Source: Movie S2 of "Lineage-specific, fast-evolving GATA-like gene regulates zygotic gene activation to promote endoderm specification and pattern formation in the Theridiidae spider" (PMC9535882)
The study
The authors compared RNA from cells taken from different regions of early spider embryos, picked 19 candidate genes, and tested them by parental RNAi (pRNAi): double-stranded RNA is injected into adult females and the eggs they lay are filmed.

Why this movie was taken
It compares live embryos from mothers injected against three of these genes with controls. Panels, left to right, as labelled: gfp pRNAi (control, a non-spider gene; two whole embryos), g26874 (fuchi) pRNAi (four), g7720 pRNAi (two) and g4238 pRNAi (two). Whole eggs in oil are seen under a stereo microscope with a colour camera; no fluorescent marker is described, and colour and brightness differ between panels. Each panel has its own clock (days:hours:minutes since recording began); starts are aligned by the timing of blastoderm formation. The gfp panel also shows hours after egg laying (AEL), 7 to 65 h. Images were taken every 5 or 10 min. Scale bar 100 µm.

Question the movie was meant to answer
Does lowering each gene change how the embryo develops compared with the control, and if so, when and how?

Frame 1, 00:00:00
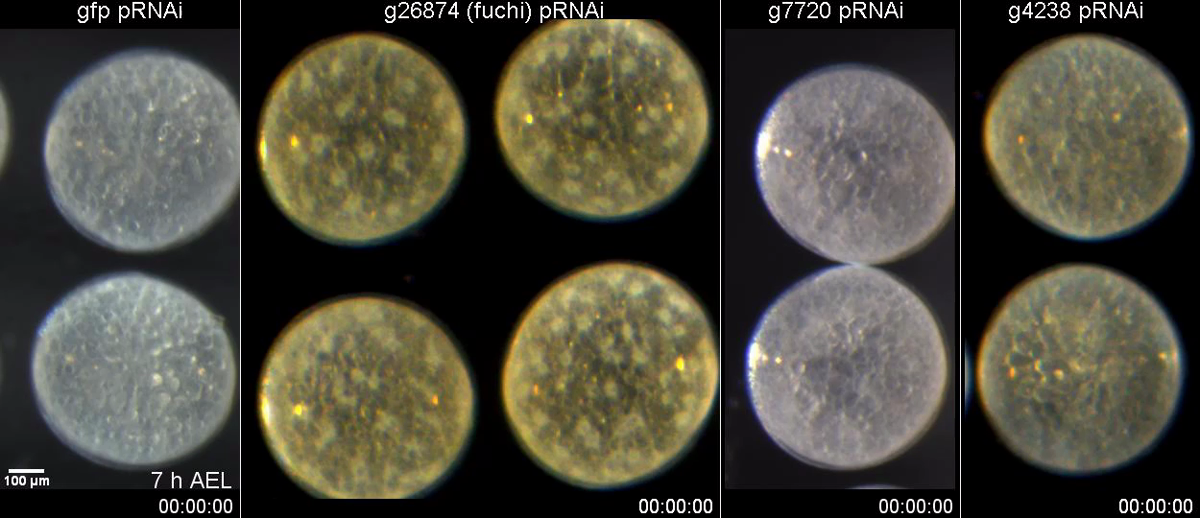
These are whole spider eggs early in development, each a large yolk mass in which cleavage nuclei, wrapped in islands of cytoplasm (energids), come to the surface and build a blastoderm. In normal *Parasteatoda* embryos, cells then concentrate in one hemisphere as a germ disc while the other side stays sparse and yolky. A group of cells internalised at the disc centre, the cumulus, later migrates toward the rim; the disc then opens and reorganises into a germ band with head-to-tail segments. The injected mothers supply dsRNA to their eggs, so the experiment asks whether fuchi, g7720 or g4238 is needed for any of these steps, with gfp dsRNA controlling for injection.

At 7 h AEL in the control, the embryos are still round and yolk-filled, with no germ disc or visible axis. Energids are probably the separate pale patches scattered across all four fuchi embryos, which suggests nuclei have reached the surface. The patches are only the cytoplasm around each nucleus: in other work cells are already separated by membranes from about the 16-nucleus stage and cell outlines are invisible in bright field (PMC4982120), so the dark spaces between patches need not be empty of cell. Comparable patches are hard to make out in the other groups, but lighting and contrast differ and alignment is only approximate, so this is not yet evidence of a knockdown effect.

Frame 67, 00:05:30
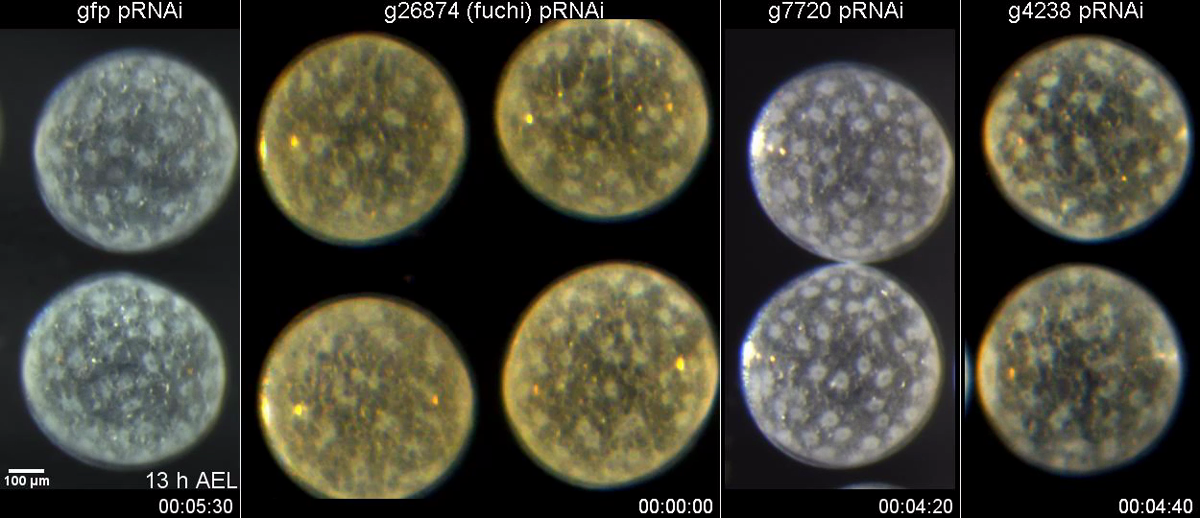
The energids are arriving at the egg surface and starting the blastoderm in the control and in the g7720 and g4238 knockdowns. In the control, faint pale patches emerge from the yolk around 10 to 11 h AEL and are distinct and spread over the visible surface by 13 h. Each is probably a nucleus with its cytoplasm, carried outward from the interior as cleavage continues, displacing the light-scattering yolk beneath the surface.

The g7720 embryos go from a few blurred patches to many crisp, closely spaced ones, so arrival is probably joined by further division. The g4238 embryos follow, their patches sharpening late in the interval. Neither knockdown blocks this step, and the small differences in density could be alignment or lighting.

The fuchi panel is held at its first frame, so it says nothing about fuchi yet. The patches there earlier reflect a recording begun at a later stage, so the groups did not start at equivalent stages.

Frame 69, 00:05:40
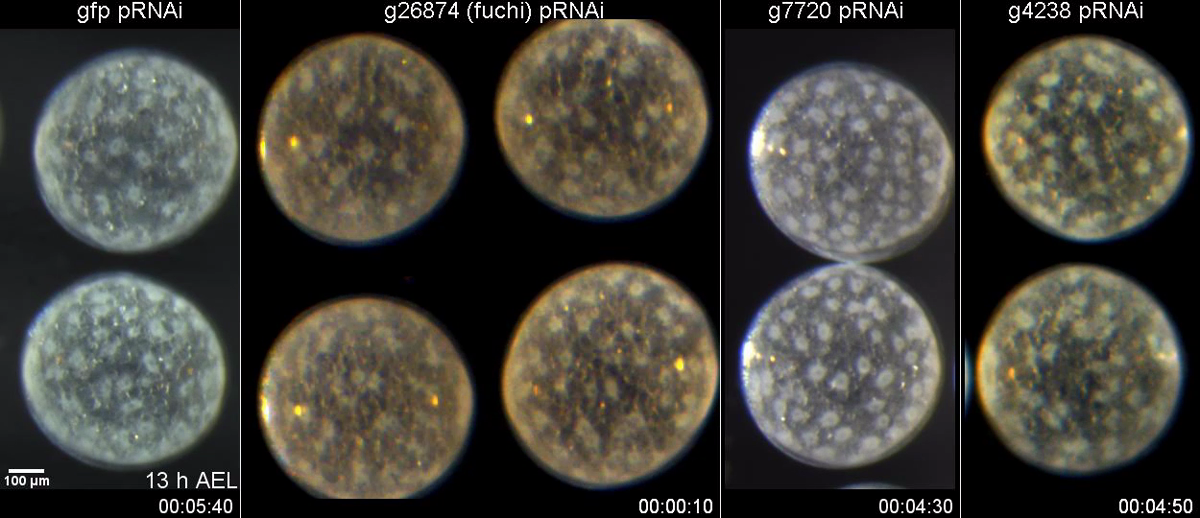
The fuchi knockdown embryos now start to play, entering at about the stage the control has reached at 13 h AEL, with energids at the surface but still separated by yolk. This supports the earlier reading that the panel was being held so that blastoderm formation would line up. In one fuchi embryo, an elongated energid gives way within 10 minutes to two smaller patches lying side by side, while its neighbours stay put. This is probably a nuclear division with the surrounding cytoplasm splitting between the daughters, so cleavage seems to continue despite the knockdown. The overall tint change in these embryos is lighting or camera adjustment.

The g4238 energids become rounder and more distinct, especially in one embryo, probably as cytoplasm gathers around each nucleus at the surface or re-forms after a division. The control and g7720 embryos barely change. No group yet shows a germ disc or a clear knockdown defect.

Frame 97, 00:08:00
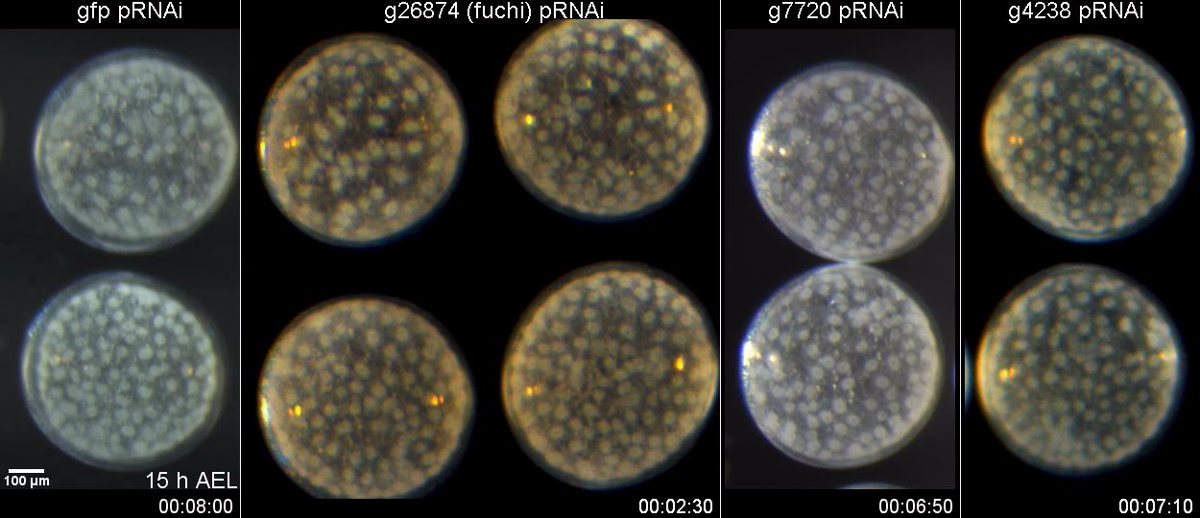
The energids are multiplying into a more regular blastoderm in every group, the fuchi knockdown included. In the g4238 embryos, large irregular patches give way to more numerous, smaller, round ones, mostly between about 06:00 and 06:30 on their clock, as expected from a round of division without growth. The control becomes similarly populated by 15 h AEL, and the lower fuchi embryos do so within about two hours of their recording. The upper fuchi embryos keep larger, sparser patches over darker yolk, perhaps from slight asynchrony or the side facing us.

The embryo also draws away from its egg envelope, leaving a thin clear rim in the control, fuchi and g4238 eggs; the doubled light reflections in the latter two fit two separated surfaces. This probably reflects surface contraction, with fluid filling the perivitelline space. In g7720, patches become somewhat smaller and denser, but separation is harder to judge. None of the knockdowns blocks blastoderm formation so far, and no germ disc has appeared.

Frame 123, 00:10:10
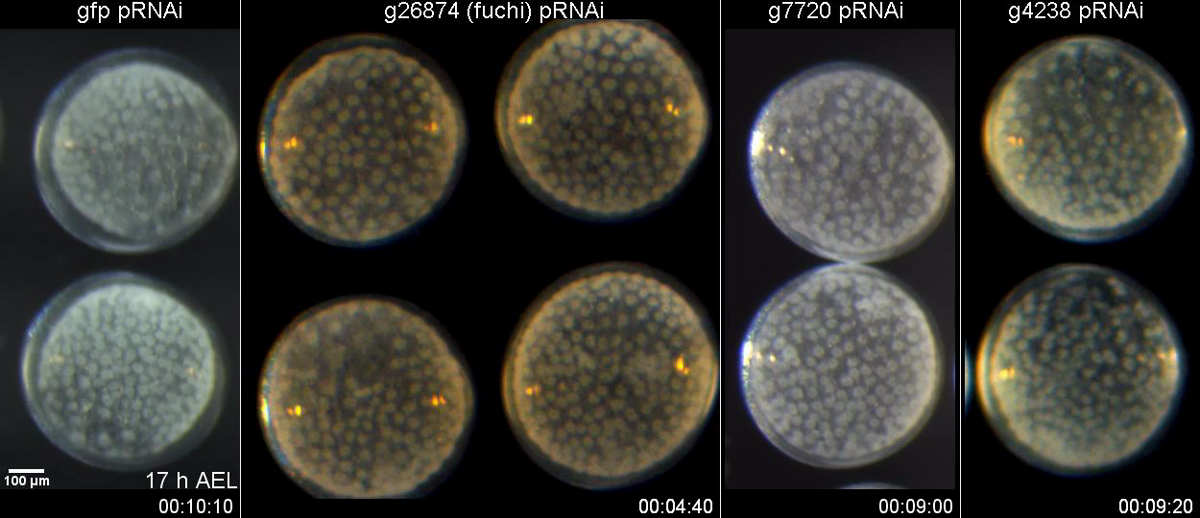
The blastoderm is becoming a finer cell layer, and its cells are starting to distribute unevenly, probably the first step toward a germ disc. This is clearest in g4238: small, crowded cells collect on one side of each embryo while the opposite side stays sparse over dark yolk, a difference that builds mainly after about 08:30 on their clock. Smaller, more numerous patches suggest continuing division. In other work, though, the asymmetry comes from coordinated shape change: future disc cells shrink and extrude yolk, without single-cell migration and even when division is blocked (PMC4982120). In the control, the upper embryo develops a denser, paler region beside darker yolk by 17 h AEL, the lower one grows sparser along one edge, and the fluid-filled gap under the envelope widens.

The fuchi knockdown also begins to break uniformity. The lower-left embryo now has a patch of yolk with few cells on one side, while the upper embryos fill in with regular, closely spaced patches, so their earlier sparseness was probably slight asynchrony. A loose pale cluster of cells is visible in both right-hand fuchi embryos and in the lower g7720 embryo, perhaps the earliest sign of internalisation. Otherwise g7720 cells remain evenly spread, which viewing side and imperfect alignment could explain. None of the knockdowns shows a clear defect yet.

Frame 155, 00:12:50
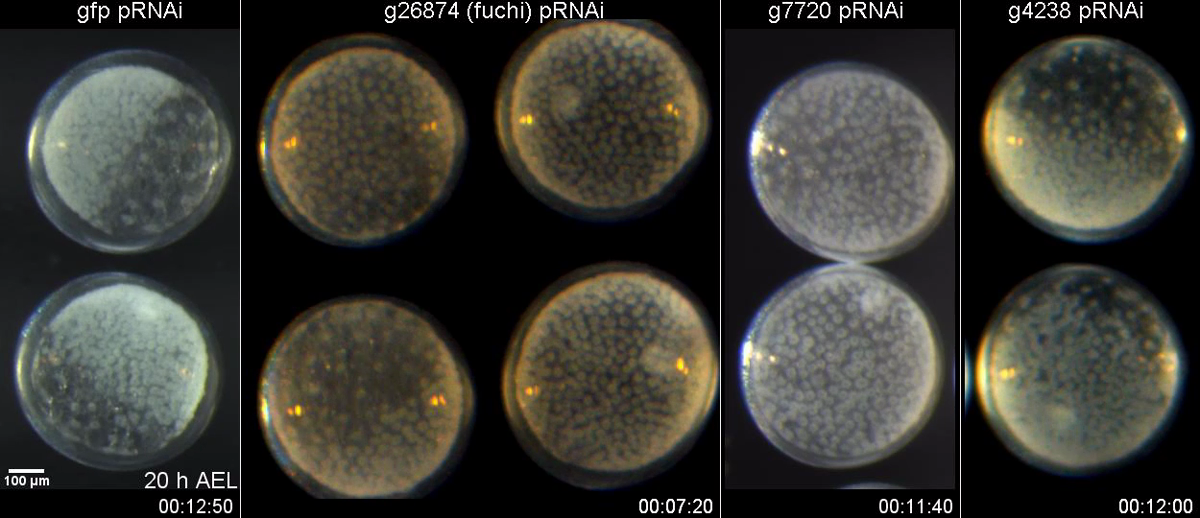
The control embryos are sorting their blastoderm into a germ disc and a sparse yolky side. In the upper one, a faint density difference at 17 h AEL becomes a clear border by 19 h and a sharp one by 20 h: small cells pack into a nearly uniform sheet, leaving large, widely spaced patches over yolk. In other work these two states are cell shapes within one continuous layer: disc cells shrink and lose yolk while extraembryonic cells become large, flat and yolk-rich (PMC4982120). Extraembryonic cells also contribute endoderm (PMC11083766).

The g4238 embryos follow, with a strong crowding gradient but a softer edge. The fuchi and g7720 embryos show no border as sharp as this; the lower-left fuchi embryo has a broad sparse side grading into its dense side. Face-on views or timing could hide a border, so a fuchi or g7720 defect is only a possibility.

Compact pale spots emerge in both right-hand fuchi embryos and the lower g4238 embryo, resembling those in the lower control and g7720 embryos. These are probably cells internalising at the disc centre, the future cumulus, suggesting that fuchi knockdown does not prevent this polarity from starting.

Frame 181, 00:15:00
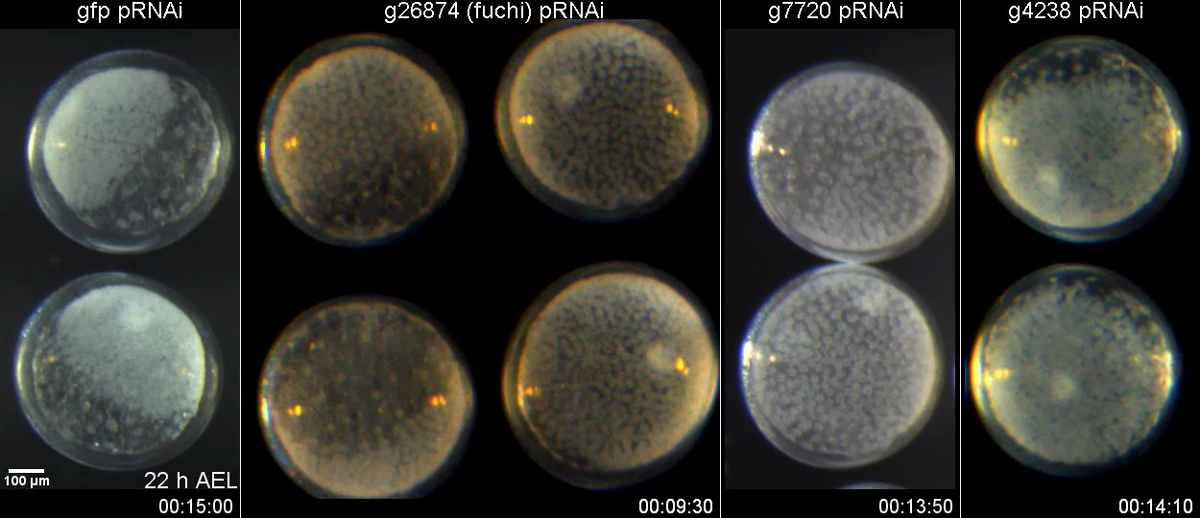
The germ disc is consolidating, fastest in the control and g4238 embryos, where cells shrink and crowd together until the dark, yolk-filled margins between their pale centres almost vanish. By 22 h AEL the control discs are almost seamless, and the lower embryo's border has sharpened. In the lower g4238 embryo, the dark margins around the pale spot largely disappear and the spot becomes crisp, as expected if cells internalise beneath a tightening sheet. The upper g4238 embryo's spot appears from the edge after about 13:00 on its clock and moves inward while the disc border shifts the same way. Whole-embryo rotation probably explains this better than cumulus migration.

The fuchi knockdown does make regional differences: both left-hand embryos now have a dense side and a sparse side, and in the upper-left one the two meet at a recognisable though irregular border. This weakens the earlier suspicion of a missing border. Yet the fuchi and g7720 embryos showing spots keep a coarse mesh of pale cell centres and dark margins, unlike g4238 seen similarly. Cells there are probably condensing and shedding yolk more slowly or less completely, though imperfect alignment remains possible.

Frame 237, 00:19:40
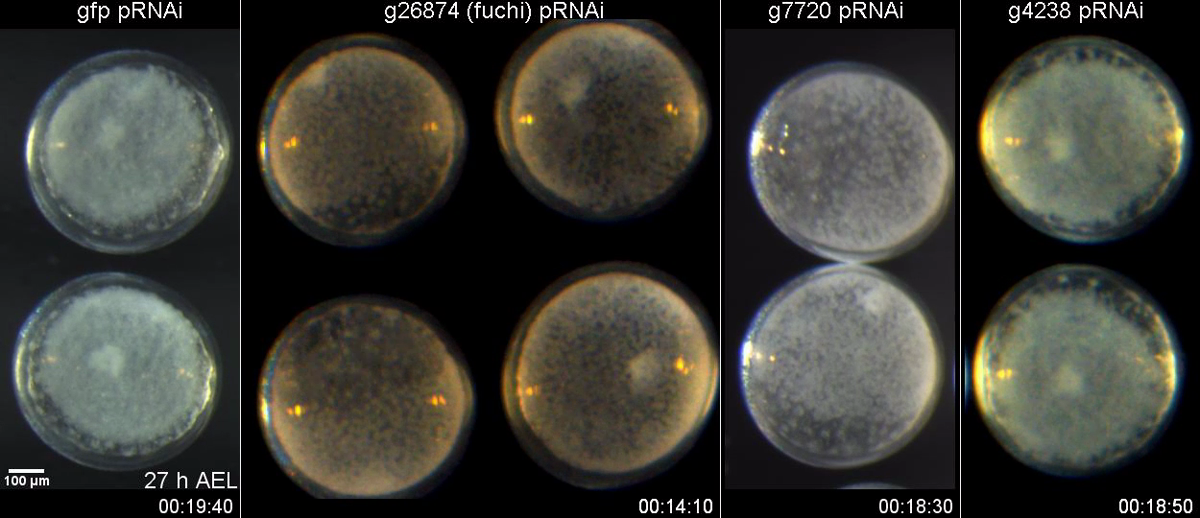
The control germ discs complete their condensation into nearly seamless epithelia, while the fuchi knockdown keeps a coarse sheet and starts to lose ground it had gained. In the upper-left fuchi embryo the sparse yolky side is largest at about 11:30 on its clock and has shrunk to a strip by 14:10; in the lower-left one it shrinks from most of the visible face to about half as smaller cells occupy its edge. A spot comes into view at the opposite edge of the upper-left embryo, so turning contributes. However, tracked cells in another fuchi embryo of this study first shift toward the disc and then return over the yolky side at a similar clock time, so spreading back is probably also under way.

Both control embryos also turn: in the lower one, the central spot and disc border shift together between 22 and 25 h AEL, and the upper spot comes into view around 23 to 25 h. This shared movement supports whole-embryo rotation, probably as denser yolk settles, rather than cumulus migration. The lower spot then becomes lobed by 26 to 27 h, perhaps as internalised cells rearrange.

The g4238 discs keep pace, smooth and ringed by sparse yolky cells. In the right-hand fuchi embryos dark cell margins persist about five aligned hours after the control lost its own, strengthening the case for impaired condensation. The lower g7720 embryo gains a denser region with a sparse margin, favouring delay there; its upper neighbour remains coarse.

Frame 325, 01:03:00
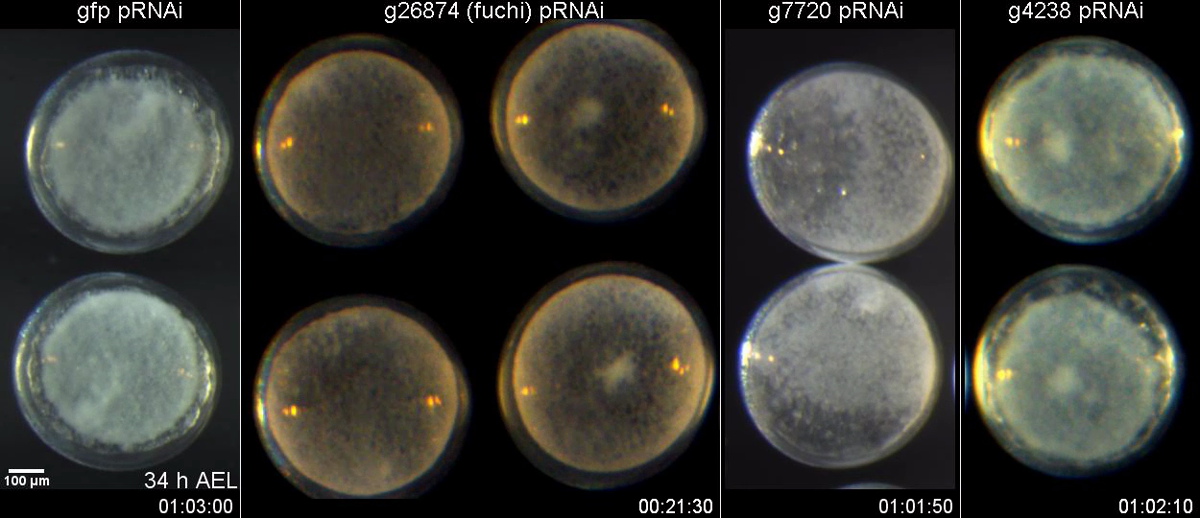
The control embryos begin to lose radial symmetry as the cumulus leaves the germ-disc centre. In the lower control the pale spot is central at 28 h AEL, has moved about 60 µm by 30 h, and draws out into a streak whose leading end is about 160 µm away by 33 h; by 34 h it is diffuse near the rim. The disc border barely shifts, so this is cumulus migration, not the whole-embryo turning seen before. The upper control's spot also spreads toward the rim. In other work, the cumulus travels beneath the surface sheet, and its BMP signals set the dorsal side (PMC5574703).

The fuchi knockdown loses its regional division instead. The sparse side of both left-hand embryos dwindles to a trace by the end of the interval, and no ring of sparse cells remains around them as it does around the control discs. Turning alone would move the sparse side but leave such a ring, so disc cells have probably spread back over the yolk, as tracked cells do in another fuchi embryo of this study. The right-hand spots drift toward the visible centre, mostly early in the lower embryo, probably by rotation, as neither approaches a rim.

The g4238 spots stay near the centre of well-closed discs, its first possible difference, though a delay remains possible. In g7720, disc cells crowd away from a widening sparse region in both embryos while the lower spot stays put, supporting late disc formation.

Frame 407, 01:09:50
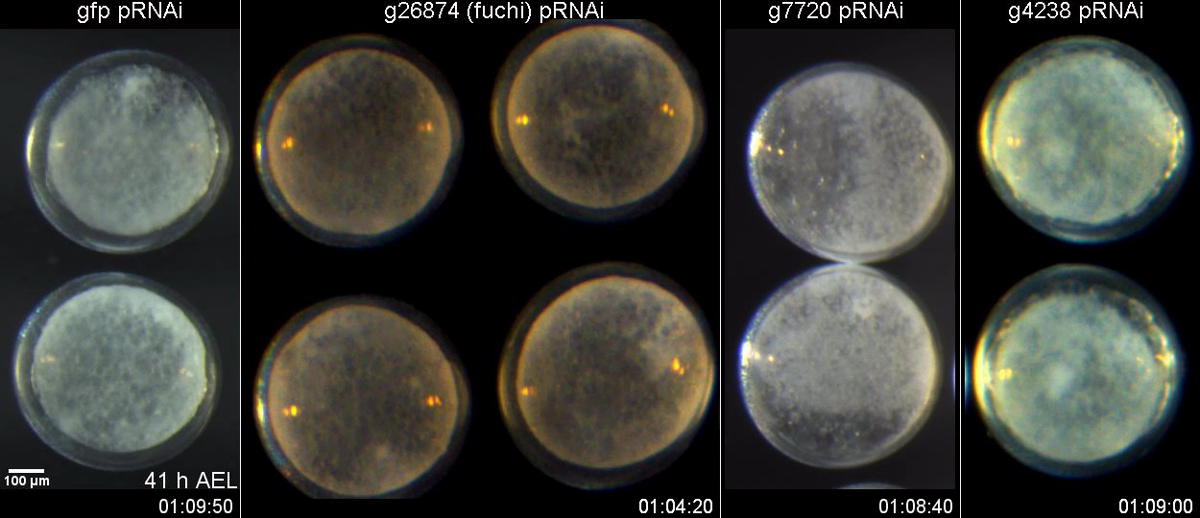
The control embryos finish cumulus migration and begin to open the germ disc. In the upper one the cumulus reaches the rim by about 36 h AEL and stays there as a bright spot while the tissue beside it becomes looser and darker by 40 to 41 h. In the lower one the compact cumulus is lost at the rim and the once-smooth sheet becomes patchy over yolk from about 36 h, most obviously by 41 h. In other work, arrival of the cumulus at the rim induces this opening (PMC5574703).

The fuchi cumulus-like clusters stretch out instead of staying compact. The upper-right one draws into a long streak from about 22:50 on its clock, and by 01:01:00 a pale patch sits near the visible edge at the streak's end; the lower-right one lengthens and sends out an arm. The streaks resemble the trail of the migrating control cumulus a few aligned hours earlier, so these cells may be starting a late, scattered migration as well as losing cohesion. The lower-right cluster's sudden move to the edge in the last hour carries the surrounding mottled cells along, so it is probably whole-embryo rotation.

The g4238 clusters blur or become irregular without leaving the disc centre, about seven hours after the control's had neared the rim; this strengthens a migration defect over a short delay. In g7720, the lower disc's border sharpens, but its spot stays put.

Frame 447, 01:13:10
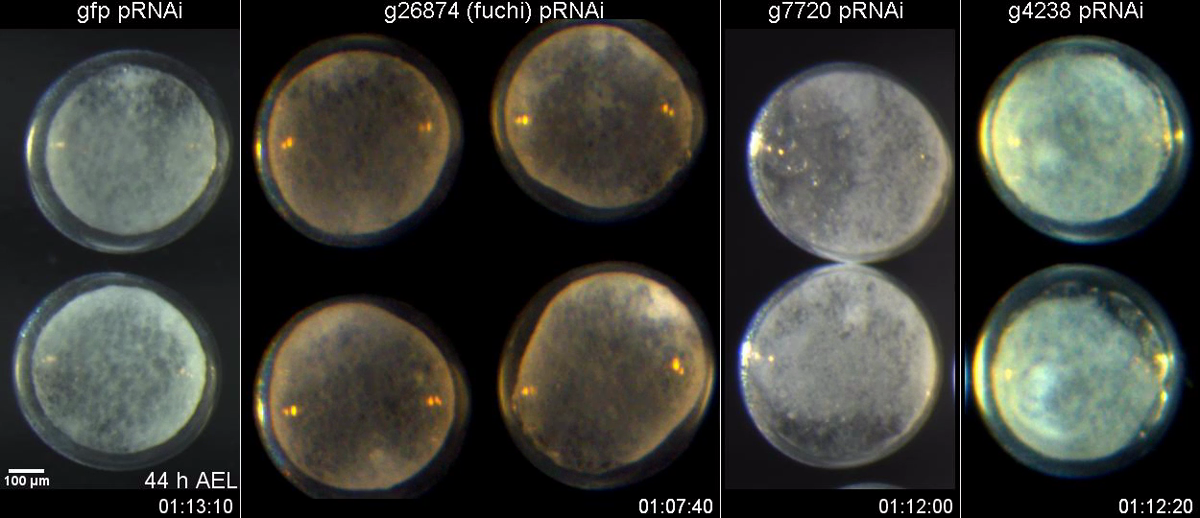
The control embryos are continuing to open the germ disc: the loosened area near the upper embryo's cumulus grows darker and wider by 44 h AEL. In the lower embryo, yolk shows through one side while the opposite edge stays densely cellular, probably as extraembryonic cells thin and embryonic cells gather toward a future germ band.

The fuchi embryos become polarised again. The upper-right embryo's streaks leave the centre within about an hour as a pale area appears at its rim, probably by rotation. The lower-right embryo's pale mass intensifies and its outline flattens, and at the opposite edge a beaded strip of dark yolk appears from about 01:06 on its clock; the upper-right embryo shows a similar beaded edge about an hour later. Cells are probably accumulating at one pole and thinning at the other. The lower-left embryo also grows paler along one edge, far from its small pale patch.

In the lower g4238 embryo, the cluster brightens and shifts modestly while arcs form beside it and the far surface pulls from the envelope. This looks more like folding or uneven contraction than normal migration, though turning may contribute. The upper cluster shifts a similar small distance the same way.

In g7720, the lower disc becomes patchy around its spot, perhaps beginning to loosen late. Spot and disc border shift slightly together, so the embryo is turning and the spot is not migrating.

